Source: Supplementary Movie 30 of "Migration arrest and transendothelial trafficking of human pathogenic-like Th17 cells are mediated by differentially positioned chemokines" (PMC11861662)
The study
The authors sort subgroups of human blood CD4+ T cells by their chemokine receptors, perfuse them over cultured human endothelial cell monolayers in flow chambers, and test what individual receptors do in the T cells' interactions with the endothelium.

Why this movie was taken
It is the inhibitor-treated half of a pair (the control is Movie 29) using human dermal microvascular endothelial cells instead of the umbilical vein cells used in most of the study. The perfused cells are CCR6-high CCR2+ CD4+ T cells from a healthy donor, treated with BMS22, a CCR2 antagonist. The endothelium was probably cytokine-activated (TNF-α, perhaps with IFN-γ), but the text does not state this exactly for this movie. Single panel, transmitted-light DIC in grey, no fluorescent marker, 20× objective. The protocol is 4 min at low shear (0.75 dyne/cm2), then 16 min at 3 dyne/cm2. The printed clock runs from 0 to about 18 min 21 s; the 99 frames are about 11 s apart on average. Scale bar 50 µm.

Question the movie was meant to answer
How do these T cells behave on a dermal endothelial layer under flow when CCR2 is blocked?

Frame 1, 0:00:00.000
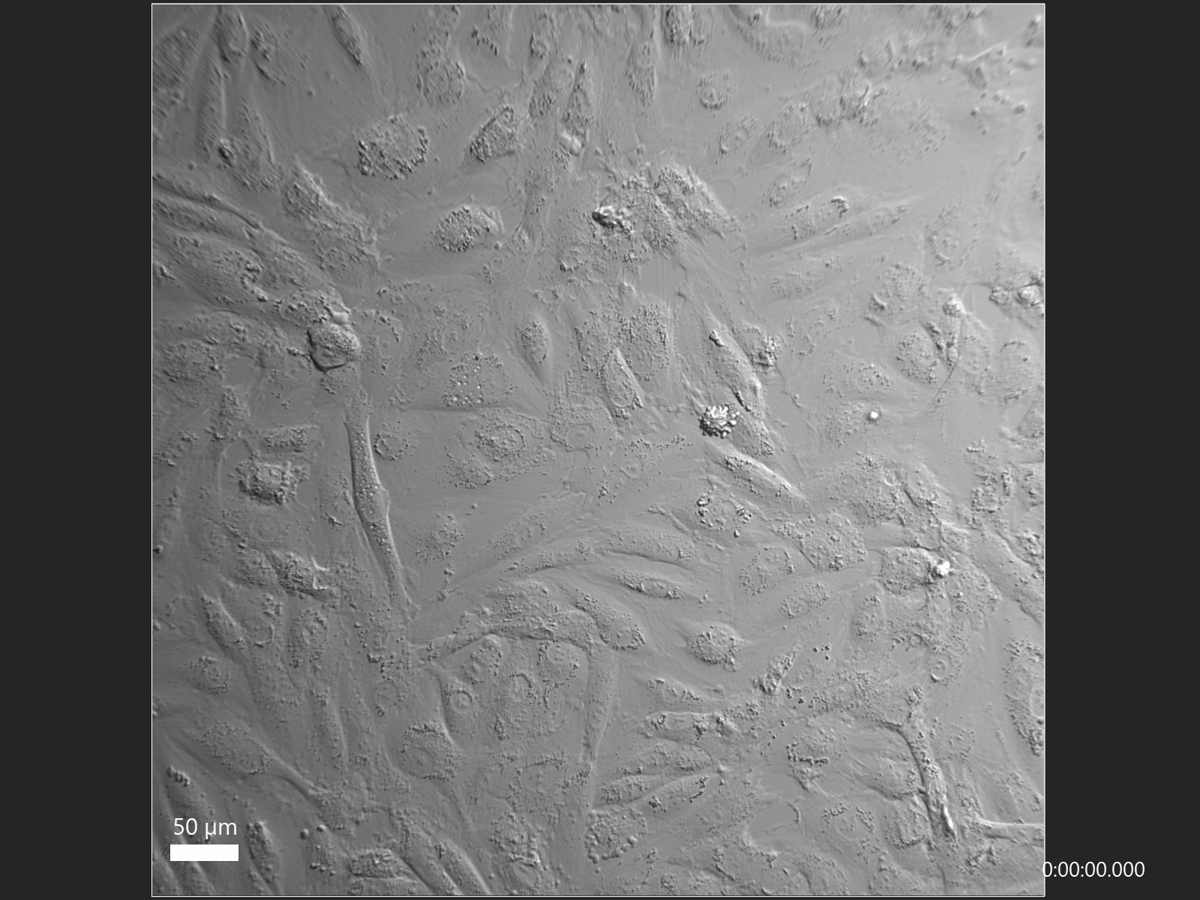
A dermal microvascular endothelial monolayer fills the field and stands in for the inner wall of a small skin vessel, before any T cell has clearly settled on it. The endothelial cells are broad and thin, with granular cytoplasm packed around oval nuclei and smooth, flat margins. Spindle-shaped cells run among them, an elongation that fits cytokine activation but does not prove it. A few compact, coarsely granular or refractile bodies are probably stressed or dying endothelial cells or debris; one or two small bright ones are near T-cell size, but a single frame cannot identify them.

In inflamed vessels generally, selectins and VCAM-1 catch T cells from flow. Chemokines held on the endothelial surface then signal through T-cell receptors to activate the integrins LFA-1 and VLA-4, so the cell arrests, polarises, crawls and may squeeze through the layer. These T cells carry CCR6, which binds CCL20, and CCR2, which binds CCL2 and is blocked here by BMS22.

If CCR2 drives arrest, few cells should hold against shear. If it drives a later step, cells should stick and perhaps crawl but stay raised on top, rather than flattening and losing relief beneath the endothelium.

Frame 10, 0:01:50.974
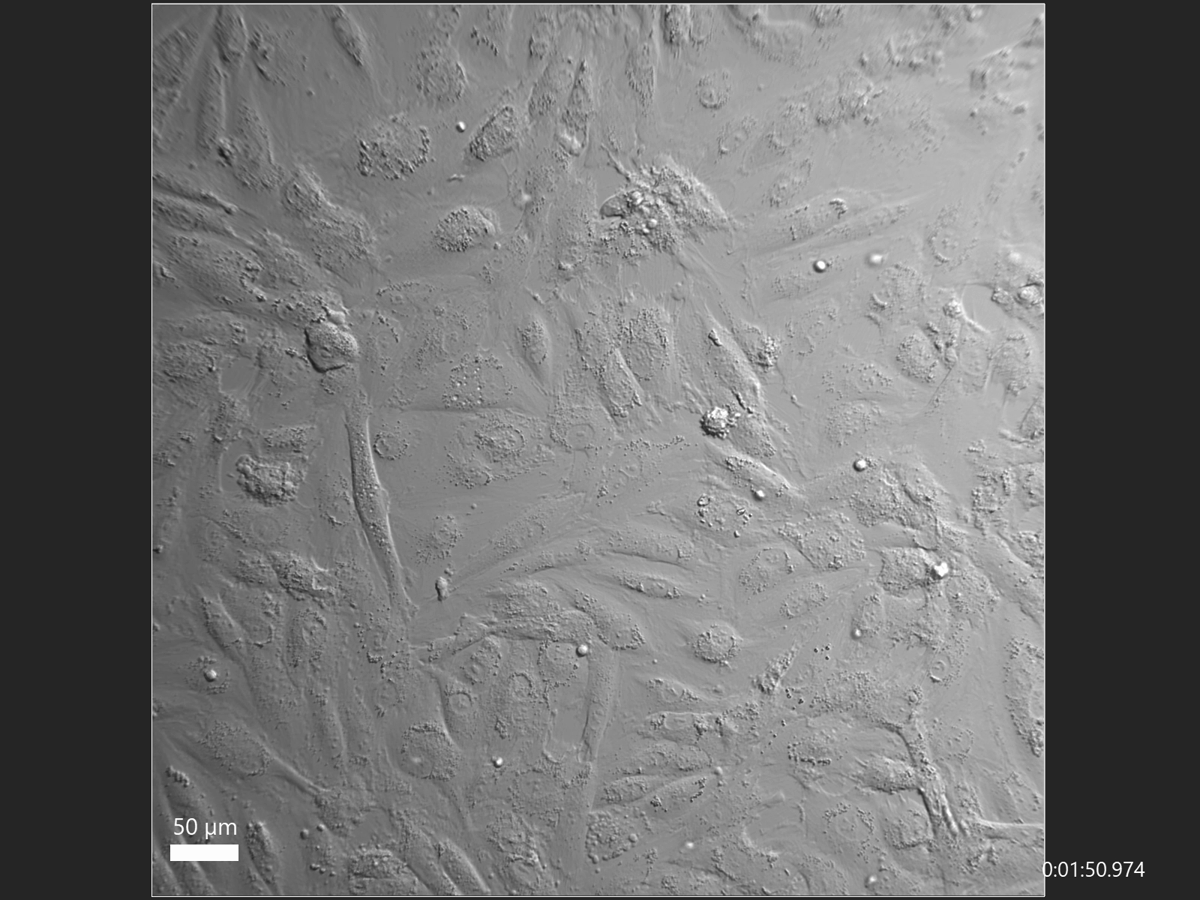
T cells are now being captured from flow, probably still in the low-shear phase, and CCR2 blockade does not prevent the first firm contacts. Several small, round, refractile cells have appeared on the endothelium. At least two stay at the same spot through successive frames, one for about a minute, longer than a brief tether would last. Others appear once and are gone, or look blurred because they are above the focal plane, so they are probably passing or only touching down.

One cell beside the long spindle-shaped endothelial cell lands round, stays in place, and elongates within about a minute. That suggests polarisation, so activating signals are probably reaching it despite BMS22, perhaps through CCR6 or another receptor. The held cells remain bright and raised, so none has visibly gone beneath the layer.

The loose bright granules on one clumped endothelial area shift, which fits a dying cell or debris. One small bright body from the first frame vanished within 25 s, so it was probably a transient T cell.

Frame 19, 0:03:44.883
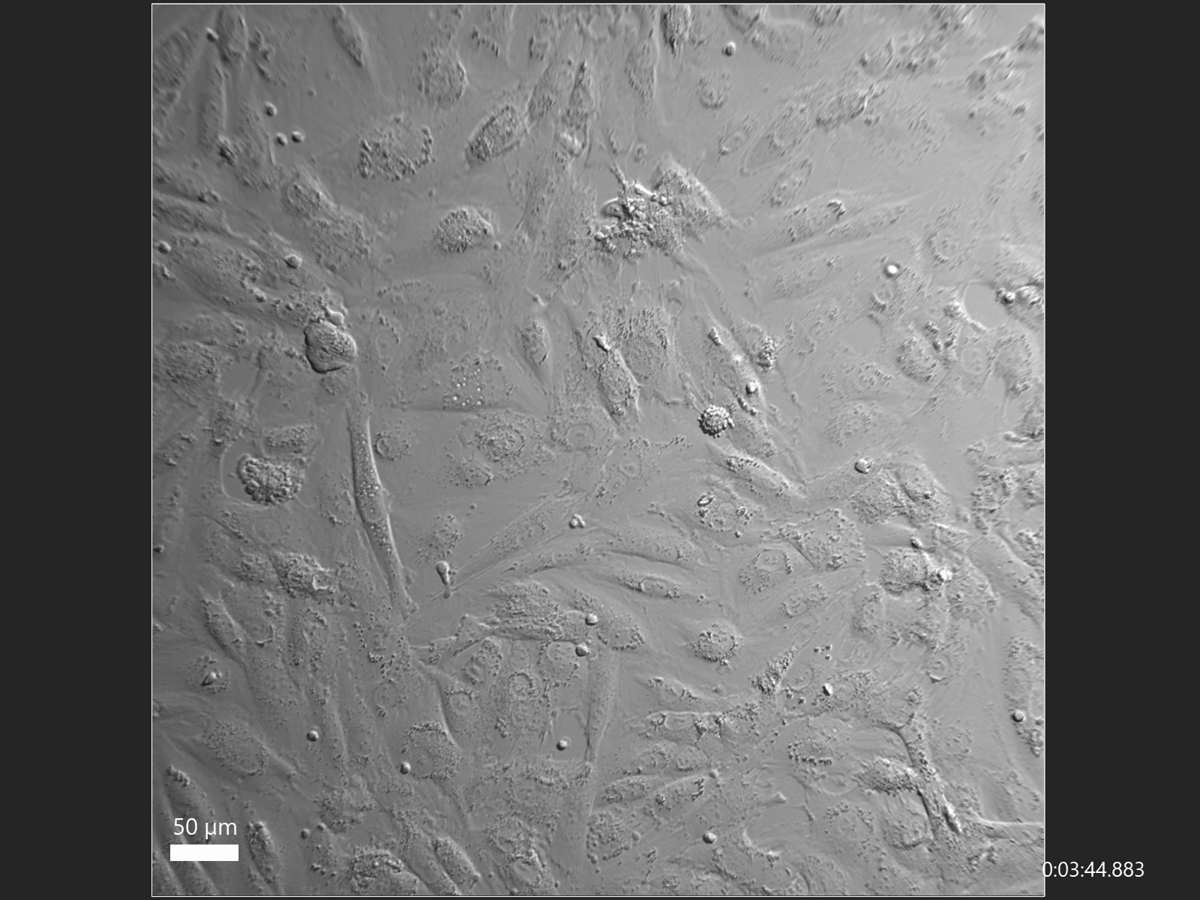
T-cell capture is speeding up under BMS22, and some arrested cells are moving on to shape change and crawling, so CCR2 is not strictly required for these steps on this endothelium. Many more round cells now dot the monolayer, but several touch down for only one frame and then leave, and the newest ones have not yet shown that they will hold.

One T cell arrives at the tip of a spindle-shaped endothelial cell at about 2:03, stays, and elongates by about 3:05. The earlier polarising cell, near the long spindle-shaped endothelial cell, is now teardrop-shaped and has crept about 10 µm, drawing out a thin tail toward its landing site, so its integrin grip is probably coupled to actin-driven movement. A cell held since the last note has begun to spread, while another has stayed round for over a minute. Response therefore varies from cell to cell.

None has clearly crossed the layer. A smooth clear patch opening near a clump of bodies probably reflects local endothelial retraction. Resistance to the higher shear remains untested.

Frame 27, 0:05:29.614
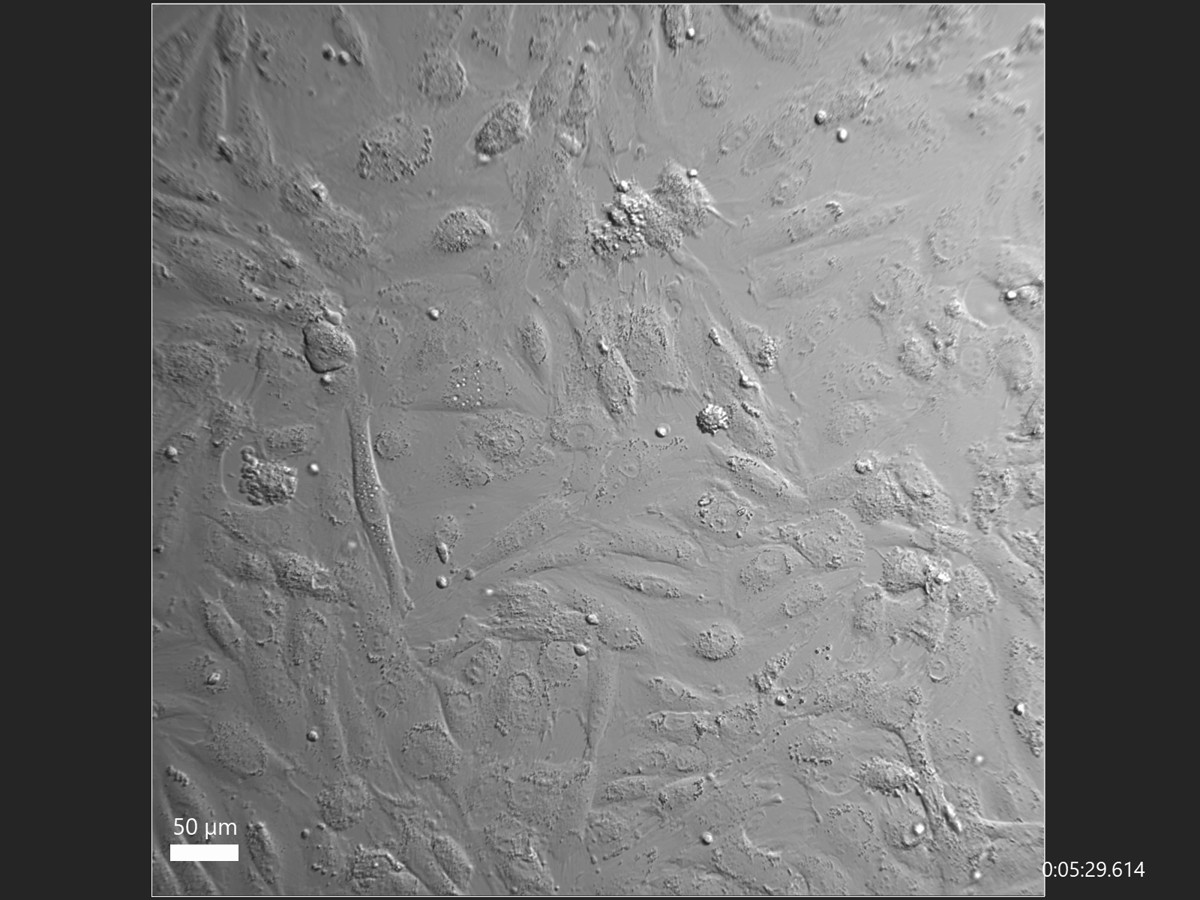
Firm arrest is now being sorted from brief contact, and CCR2 blockade still leaves some T cells able to hold and reshape. New cells keep touching down as often as before, so the step to 3 dyne/cm2 has probably not yet reached this field. Many cells round at the last note have gone, while others hold their places, including two still round on the central endothelium. Newcomers offset the losses, so contact is more a turnover than steady accumulation.

The T cell above the coarsely granular round body stays put but changes from round to irregular and spread, probably through integrin-supported actin remodelling. Another lands beside that body by 4:37, briefly becomes angular and shifts a cell diameter or two, then rounds again: tentative crawling or slipping. A round cell arrests beside the first polarised cell at about 4:50 and stays. The reshaped cells keep their refractile relief, so none has clearly passed beneath the layer.

The clumped endothelial area grows more blebbed, strengthening the reading of a dying cell.

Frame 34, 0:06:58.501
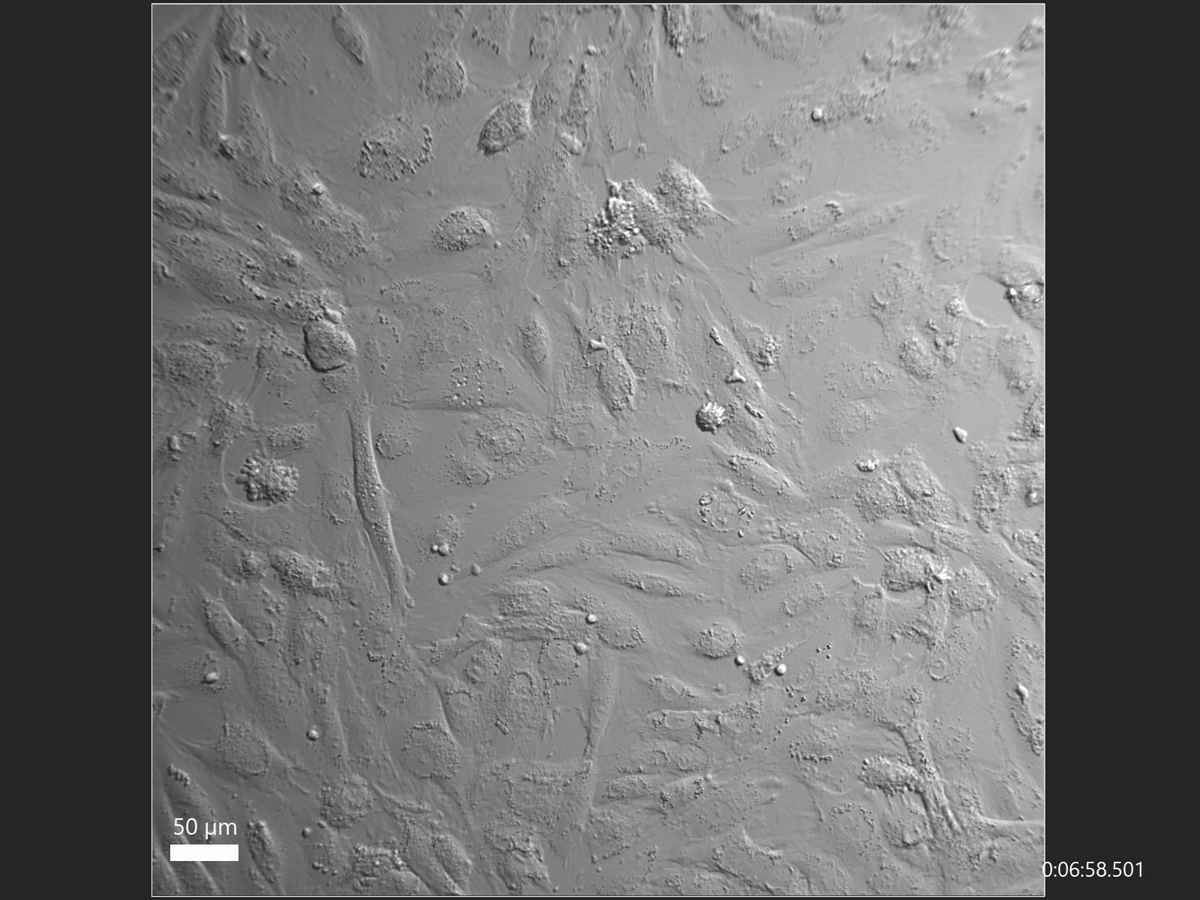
The T cell population is being stripped down to firmly bound cells. Many round cells still dot the layer up to 5:56, but new arrivals fall severalfold by 6:46 and few loose cells remain. This abrupt thinning fits the step to 3 dyne/cm2, though a drop in cells delivered is also possible. The tentative cell beside the granular round body is lost by 6:33, while the two round cells on the central endothelium hold on.

The survivors resist flow and reshape despite BMS22. One lands on smooth, thin endothelium by 5:56, is pointed by 6:21 and then holds its place, so arrest and polarisation take under a minute, probably through integrin activation driven by another receptor. The cell above the granular round body stretches, then becomes triangular, shifting by about a cell diameter as if probing. The first polarised cell stretches sideways over the edge of an endothelial nucleus, then bunches up with a small side lobe by 6:46, still bright and raised.

Two cells at a clear endothelial patch near the edge become irregular, but their strong relief does not show crossing.

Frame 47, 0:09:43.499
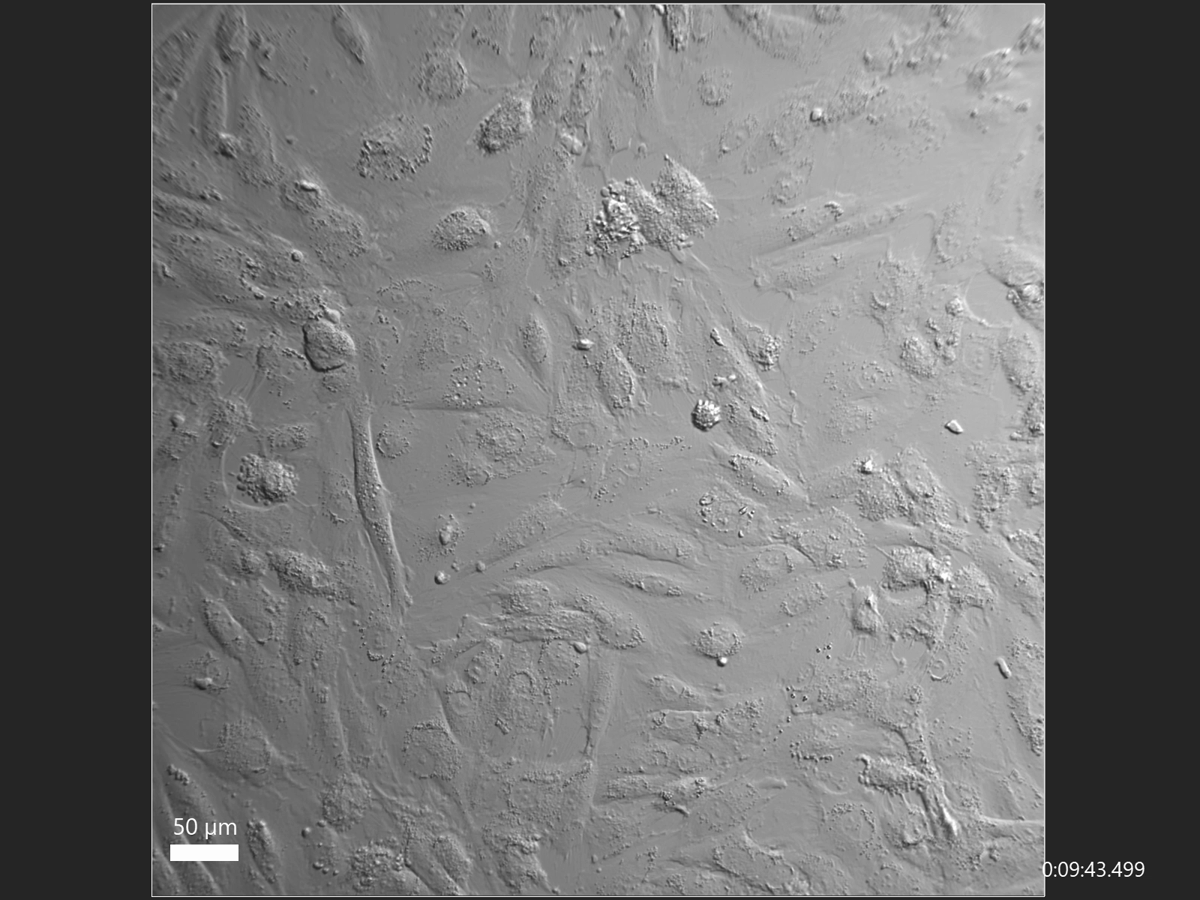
Bound T cells now begin to lose relief in place, which is how crossing looks in DIC, so blocking CCR2 has probably not made crossing impossible. The first polarised cell, over an endothelial nucleus, loses its bright rim between 7:11 and 7:48; it then lies grey among the nuclear granules and keeps changing shape, so it has probably slipped beneath the layer, just over six minutes after landing. One round cell on the central endothelium dims and shrinks stepwise from 7:36 and is gone by 8:39. Sinking would look like this, whereas detachment is usually abrupt, but the case is weaker because no flattened body is left. In this type of flow assay, transmigration is scored as stepwise darkening (PMC5869018).

Others crawl on top. The cell near the margin beside the thin endothelium stretches into a rod and advances about 20 µm in under three minutes, a pace typical of T cells. The triangular cell draws out lengthwise, probably probing.

The endothelium gives way in places. A granular cell flanked by two round T cells contracts by 7:23 and is gone by 7:48, as is one of the two, so some T-cell loss may reflect failing support. From about 9:17 a second endothelial cell bunches up.

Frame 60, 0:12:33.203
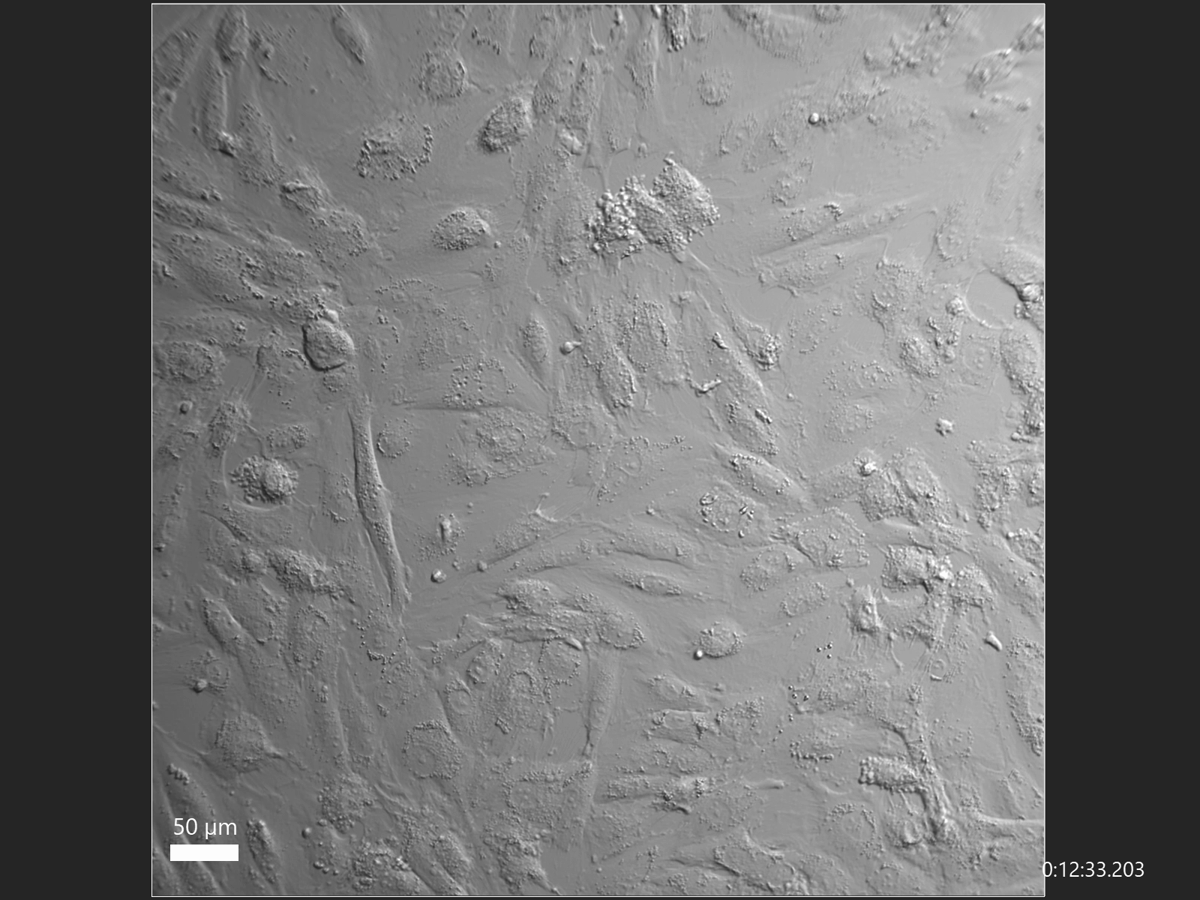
The T cells that remain are crawling, probing and in some cases flattening at 3 dyne/cm2, with almost no new arrivals, so CCR2 blockade still leaves integrin-supported movement. The rod-shaped cell near the margin advances another 20 µm or so and becomes wedge-shaped, about 7 µm per minute, and stays raised. A compact cell shifts about 15 µm around one endothelial cell body, so rounding does not always mean standing still. One central cell stretches, then gathers into a round body with a short tail.

Others sink in profile. The pointed cell on smooth endothelium spreads into a star and loses about a quarter of its relief between 9:57 and 11:16, and a long-held round cell on the central endothelium thins into a lens lying along an endothelial border. Either could be spreading on top or starting to insert at a junction. The first polarised cell stays grey and mobile over the endothelial nucleus, as expected of a cell lying beneath the layer.

The granular round body, probably a dying endothelial cell, breaks loose: it slides about 50 µm by 11:55 and is gone by 12:08. The T cell above it stays and becomes branched, so its anchorage does not depend on that body.

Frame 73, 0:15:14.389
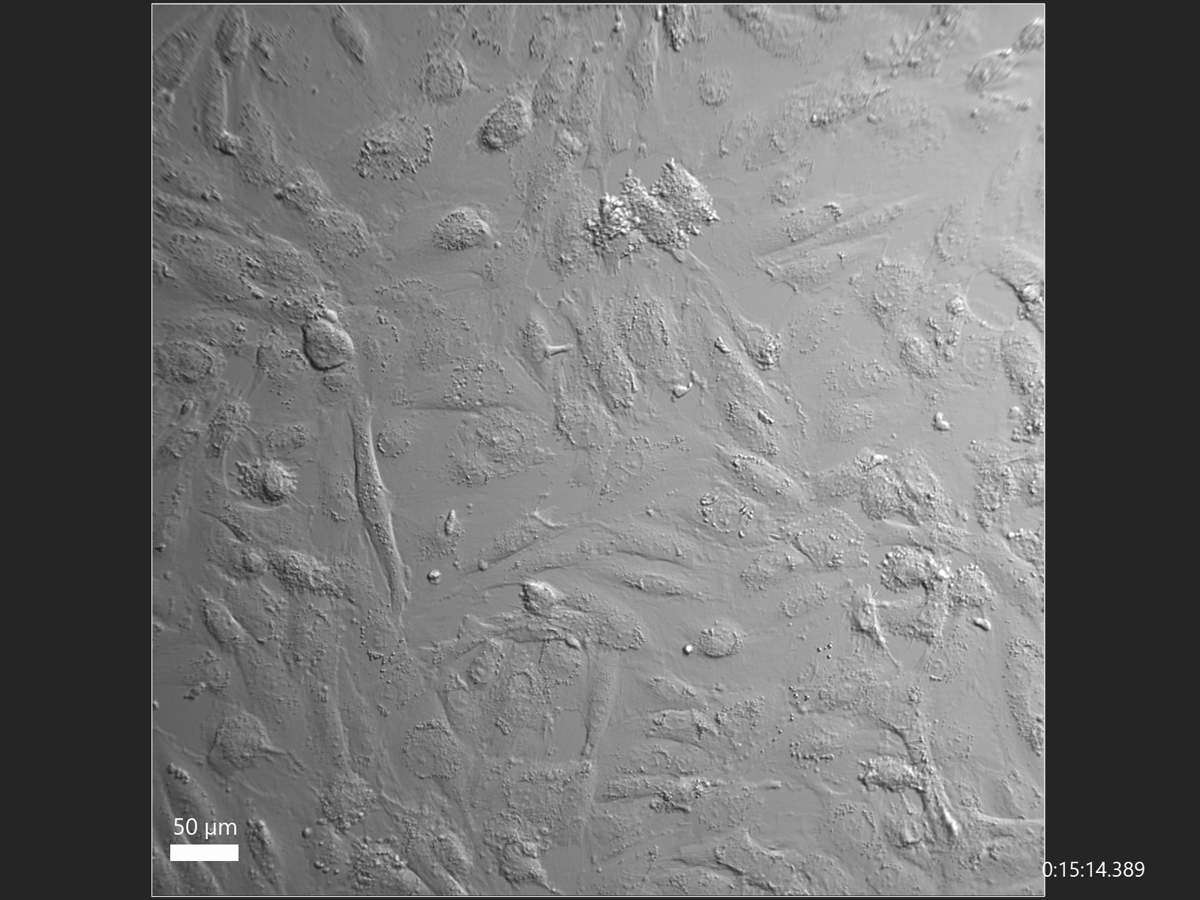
The remaining T cells keep crawling and remodelling under flow during BMS22 treatment, with almost no new arrivals, and another one fades in place. The branched cell on the central endothelium pulls its extensions in and moves about 15 µm, ending compact with a short tail. The wedge-shaped crawler travels a similar distance and becomes lobed, while the star-like cell reshapes almost in place.

On the upper endothelium, a cell that had stayed round for minutes dims and shrinks at its site from about 13:48 and is only a faint spot by 15:14. Such slow darkening fits passage beneath the layer better than abrupt detachment, although collapse of a dying cell could look similar.

The other central cell with a short tail stays round until about 13:23, then draws out into a thin rod whose bright body shrinks and whose tip touches a neighbouring endothelial cell. It may be flattening or probing a junction, but its sharp outline does not establish transmigration.

Another endothelial cell gathers into a raised mound, and a ragged one narrows to a tapered strand, so the monolayer's own retraction continues and could open gaps independently of T-cell signalling.

